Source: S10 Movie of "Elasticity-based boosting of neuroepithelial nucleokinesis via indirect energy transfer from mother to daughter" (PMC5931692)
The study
The authors use live imaging, mechanical experiments and simulations in the embryonic mouse cerebral wall to ask how neural progenitor cells coordinate the movements of their nuclei towards and away from the apical surface, where they divide.

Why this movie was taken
It is part of the description of the space just beneath the apical surface, which is filled largely by the thin apical processes of non-dividing (non-M-phase) cells. It shows one apical process of a ventricular zone cell in slice culture. The caption does not name the labels; from the methods, the process is probably marked by membrane-targeted LynN-EGFP, and the mesh of cell outlines in the apex panel by ZO1-EGFP (transgenic mouse). Left: 3D reconstruction, apical end down, with coloured lines marking levels; it looks the same in the first and last frames. Right: horizontal (en face) sections at 7.5, 4.5 and 1.5 µm depth and at the apex. Stacks covered over 18 µm at 0.75-µm steps, every 8 s; the printed clock runs from 0 to 384 s. The blue cube is labelled 2 µm.

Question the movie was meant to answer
What shape does an apical process have at different depths, and does it change over minutes?

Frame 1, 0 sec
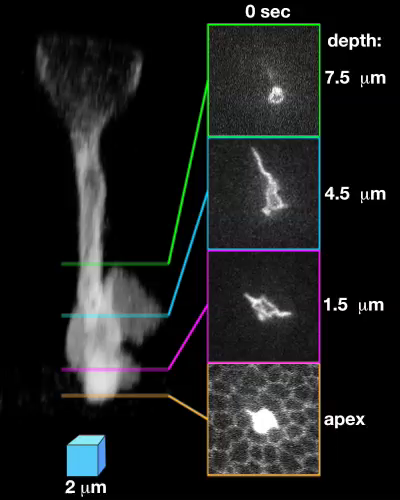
The cell is a neural progenitor of the embryonic cerebral wall, a long bipolar cell whose apical process anchors it to the ventricular surface. Other work shows that its nucleus travels away from this surface after division and returns to divide there, while the process keeps its apical attachment through a belt of cadherin-based adherens junctions; these cells lack tight junctions (PMC7025593) but keep ZO1, which outlines the junctional mesh here. Where the nucleus is away, only this slender process occupies the subapical space, packed among its neighbours' processes. The experiment asks whether it is a fixed cable or a pliable structure that reshapes within minutes.

At the start, this process is already far from a simple cylinder. It widens basally, probably toward the soma, and narrows to a small, closed membrane ring at 7.5 µm. At 4.5 µm it sends out a long, thin extension, which the reconstruction suggests is part of a sheet-like flange. At 1.5 µm its outline is angular and hollow, as expected for a membrane label, with pointed projections on opposite sides. These probably wedge into gaps between unlabelled neighbours. At the apex the cell forms a compact endfoot within the ZO1 mesh of junctions, with one short spur. A single frame cannot say which of these shapes are stable.

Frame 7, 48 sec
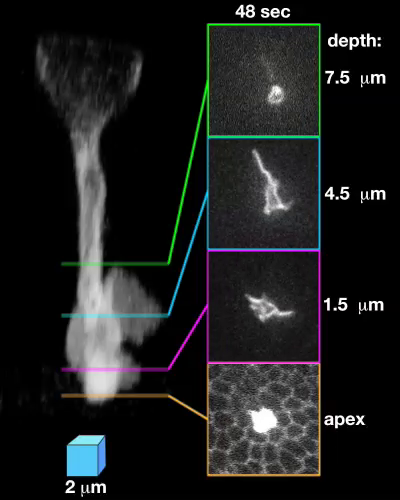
The process proves pliable within less than a minute, and it reshapes mainly along its sides while its attachment holds. At 1.5 µm the membrane outline redraws itself: a cleft opens beneath the upper projection, leaving a second, shorter point on that flank by 48 s, and the opposite projection becomes slimmer and straighter. At 4.5 µm the base of the process spreads into a more open triangle with a sharper corner, while the long extension persists with little change, so that flange is stable on this timescale.

The small ring at 7.5 µm barely alters, and the endfoot keeps its place among the same ZO1-outlined neighbours, although its spur looks blunter. Junctions probably hold the apex, leaving the membrane just above freer to move. Seconds-scale change is fast enough for actin-driven protrusion, but unlabelled neighbours pushing into this process could carve the same cleft; the label cannot separate the two.

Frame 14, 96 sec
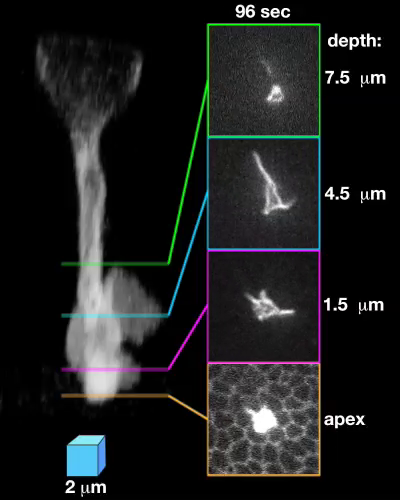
The process now grows a new side projection while giving up an older one, so its subapical contour is turning over rather than just swelling or shrinking. At 1.5 µm a faint nub on the upper flank extends into a distinct finger, mostly after 64 s. The cleft and second point noted at 48 s fade back into the body, so they were short-lived. The opposite projection stays anchored in place and straightens.

Reshaping also reaches the other depths: the ring at 7.5 µm becomes triangular, and at 4.5 µm the hollow base narrows while the long flange persists but loses its kink. The endfoot keeps its junctional neighbours as its spur lengthens again, reversing the earlier blunting.

Local outgrowth beside local loss argues against simple rigid drift. Actin-driven protrusion is a plausible cause of the finger, but it could equally be filling a gap left by shifting, unlabelled neighbours. Small changes in focal depth could contribute to the spur.

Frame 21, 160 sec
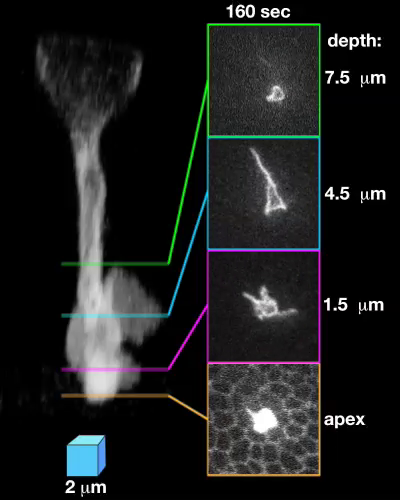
The process keeps remodelling each flank independently. At 1.5 µm the finger that appeared by 96 s lengthens, so it is a lasting outgrowth rather than a flicker, and the projection beside it extends and sharpens. The body between them rounds from an angular wedge into a more open ring. The opposite projection first strengthens and reaches slightly farther, up to about 144 s, then turns slightly upward and loses roughly 40% of its signal by 160 s while keeping most of its length. Its neighbours stay bright and the ZO1 mesh stays equally sharp, so bleaching or a general loss of focus is unlikely; this flange is probably thinning or tilting out of the plane.

At 4.5 µm the short side corner of the base withdraws, leaving a compact triangle, while the long flange persists and reaches slightly farther. At 7.5 µm the main outline stays small and triangular, but a faint streak running from it in the direction of the 4.5 µm flange largely fades between about 112 and 150 s. That streak is probably the flange's basal edge dropping below this level. The endfoot and its spur hold their place among the same ZO1-outlined neighbours, again placing most of the pliability above the junctions. Gain and loss on different sides fit local protrusion and withdrawal, or passive moulding by unlabelled neighbours.

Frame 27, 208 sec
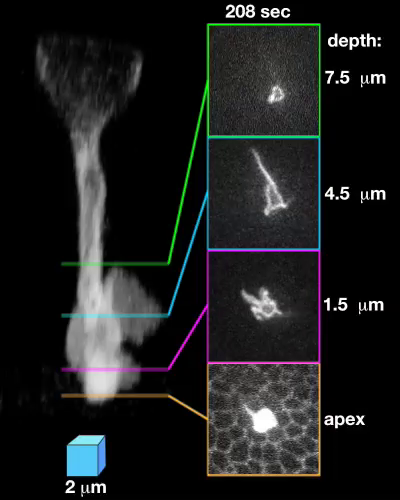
The process loses most of one flange at 1.5 µm while enlarging the opposite side, so the turnover seen earlier now removes a projection that had lasted since the start. The dimming that was already under way at 160 s continues along the flange's length, and by just after 192 s only a short spike remains with a faint trace beyond it. Because it fades in place rather than shortening steadily from its tip, the sheet's edge has probably thinned or moved out of this plane, as suspected earlier; full withdrawal is not shown. The ZO1 mesh keeps its sharpness meanwhile, which argues against a shift of the whole tissue.

Meanwhile the projection on the other side broadens from a thin line into a blade, and a notch splits the flank below it into lobes. The finger between persists but becomes blunter.

The long flange at 4.5 µm, the outline at 7.5 µm and the endfoot among its ZO1-outlined neighbours change little, although the short side corner of the 4.5 µm base extends again. One flank's loss beside another's gain could reflect cytoskeletal remodelling or neighbours squeezing membrane from one gap while opening another.

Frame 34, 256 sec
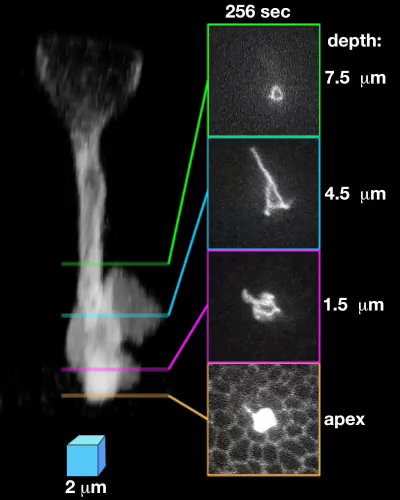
The process now draws in its upper flank and compresses its core at 1.5 µm, so even the finger that had persisted since about 96 s proves temporary. That finger shortens and widens gradually into a broad shoulder leaning to one side, while the notch below fills and its lobes merge. The round, membrane-bounded interior flattens into a slit, most clearly toward 256 s. Soft signal beyond the lower wall suggests that membrane there slopes through the plane. The blade on the other side keeps its length but bends at its tip.

The flange that faded earlier has not returned; its faint remnant is almost gone, leaving a blunt stub, so the loss at this depth is lasting so far. Flattening of the core together with finger loss would fit squeezing by unlabelled neighbours, though cortical contraction could do the same.

The 4.5 µm flange holds. At 7.5 µm the outline stays closed but withdraws the side corner it had gained by 96 s, so reshaping is milder there rather than absent. The endfoot keeps its ZO1-outlined neighbours, and its spur persists.

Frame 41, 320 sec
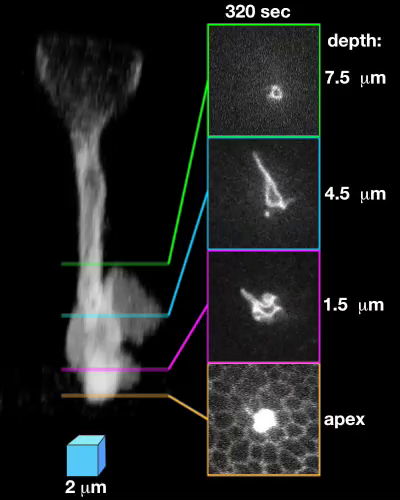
The process straightens its blade and folds its upper flank into a separate lobe, so even the surviving projections keep changing shape. At 1.5 µm the blade's bent, blunt tip becomes a straight taper between about 288 and 304 s, with little change in reach. The broad shoulder rounds into a knob as the cleft beside the blade deepens, and the slit-like interior reopens slightly into a crescent, so the earlier flattening was not a steady collapse. The faded flange stays a stub.

Higher up, the 7.5 µm outline shrinks to a smaller ring by about 272 s, roughly a fifth less in area than at the start. At 4.5 µm the flange persists, while one basal corner separates into a spot, probably still joined out of plane.

At the apex, the endfoot body holds its place in the ZO1 mesh, and its spur dims by about a quarter but remains. The spur points the same way as the blade and may be its lower edge, starting to lift away from this level; the mesh on that side also begins to soften, so focus may contribute. Neighbours pressing into the cleft, or local cortical contraction, could explain the folding.

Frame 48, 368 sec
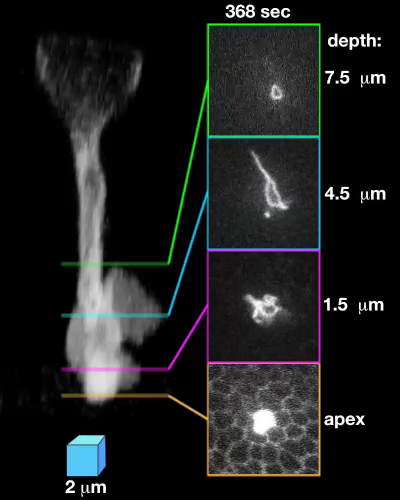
The process draws back its last long projection at 1.5 µm while its core reopens, so loss on one flank again coincides with expansion elsewhere. The blade shortens steadily to a blunt stump, and the crescent-shaped interior rounds into an open, membrane-bounded ring, reversing the earlier flattening. The knob persists, while the lower flank draws out into a separate lobe. Relief of pressure from unlabelled neighbours, or relaxation of the cortex, could reopen the core.

Faint signal spreads again beyond the stub of the old flange, either because its sheet lies just off this level or because new membrane is growing there.

At the apex the spur shortens and fades over the same interval as the blade, to a stub by about 352 s and almost nothing by 368 s. The ZO1 outlines on the spur's side soften progressively while those on the far side stay sharp, so a local tilt of the surface out of the plane may account for part of the spur and blade loss. The endfoot still keeps its neighbours. At 4.5 µm the triangle narrows to a slim loop and the flange bends slightly but persists.

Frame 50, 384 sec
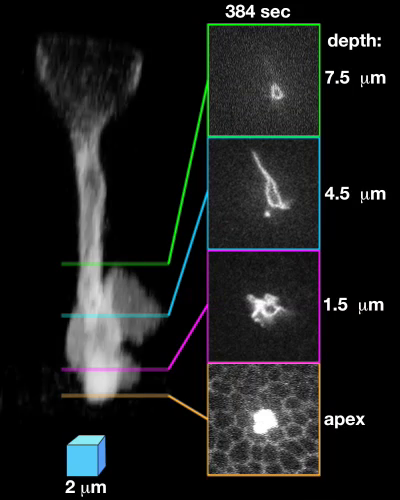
The process is still remodelling as the record ends. At 1.5 µm the stub of the old flange draws out into a short point, with faint signal beyond it; this sheet may be returning from just off the level, or a new one may be starting. The lower lobe loses its closed outline and becomes a ragged finger with small spots, probably membrane folding or sloping through the plane. The blade remains a blunt stump and the core stays open, so its reopening outlasts the squeeze.

The endfoot becomes more notched but keeps its place. Its spur is now absent, and the ZO1 outlines on that side remain softer than at the start, so a tilt of the surface cannot be separated from true withdrawal.

The 7.5 µm ring persists, smaller and narrower than at the start, and the long 4.5 µm flange persists too. Over 384 s, this one process behaves as a pliable, flanged structure, changing most just above a stable apical attachment. Whether it moves itself or is moulded by unlabelled neighbours remains unresolved.

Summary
The neural progenitor holds its place at the ventricular surface through an apical endfoot, while the slender process above it extends side flanges, probably into gaps between unlabelled neighbours. The endfoot stays within the same ZO1 mesh throughout, so the anchor holds while the membrane 1.5 µm above it is remodelled. At that level the process grows a finger by 96 s. One flange present from the start strengthens until about 144 s, then fades between about 150 and 208 s as the opposite blade broadens. The finger shortens and the core flattens to a slit by 256 s. The upper flank then folds into a knob by 320 s. The blade shortens to a stump by 368 s while the core reopens, and it remains open at 384 s. The apical spur fades mainly between 320 and 368 s. At 4.5 µm a long flange persists while its base narrows. At 7.5 µm the process stays a small closed outline, which gains and then loses a corner and ends about a fifth smaller. Actin-driven protrusion and moulding by neighbours could both produce these changes.

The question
The movie answers this clearly for this one process. Its shape depends on depth: a small ring or triangle at 7.5 µm, a hollow base with one long flange at 4.5 µm, a many-pointed outline at 1.5 µm and a compact endfoot at the apex (0 s). It also changes within minutes, most strongly at 1.5 µm: outlines taken 192 s apart overlap on average by about 63% there, against about 80% at 4.5 and 7.5 µm and 87% for the endfoot, whose saturated signal shows only its edge. The movie answers only partly for apical processes in general, because one cell is shown and the reconstruction is not updated. The same study's electron-microscopy movie (S12) shows sheet-like flanges on three more processes, so the shape is not peculiar to this cell. This movie does not show what drives the changes. The caption of S11 reports that myosin II inhibition with blebbistatin reduced the protrusions' motility, which points to an actomyosin contribution in this cell, its neighbours or both.

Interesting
1. The process gains membrane on one flank as it loses it on another, and its core narrows and reopens. Neighbours may be exchanging space, or cytoplasm may shift within the process. The shape changes are clear, but the coupling is uncertain. Two-colour labelling of adjacent cells, with actin or myosin inhibition in single cells, would test it.

2. Some flanges may shift along the apicobasal axis. A faint streak beside the 7.5 µm ring, aligned with the 4.5 µm flange, is present from the start and largely fades between about 112 and 150 s, while the 4.5 µm flange reaches slightly farther. This fits a sheet whose basal edge slides down, with moderate confidence. At 1.5 µm another flange fades in place from about 150 s while the ZO1 mesh stays sharp, and signal returns at its stub by 384 s; whether that is the same sheet is uncertain. Time-resolved 3D reconstruction from the existing stacks would test this.

3. The apical spur vanishes as the blade above it, pointing the same way, shortens. They may be one sheet withdrawing across a junctional border. Confidence is low, because the ZO1 outlines on that side soften over the same period while those on the far side do not, as a local tilt would produce. Separate colours for ZO1 and membrane, with the surface level tracked in each stack, would show whether the spur withdrew and whether it lay above or below the junction.

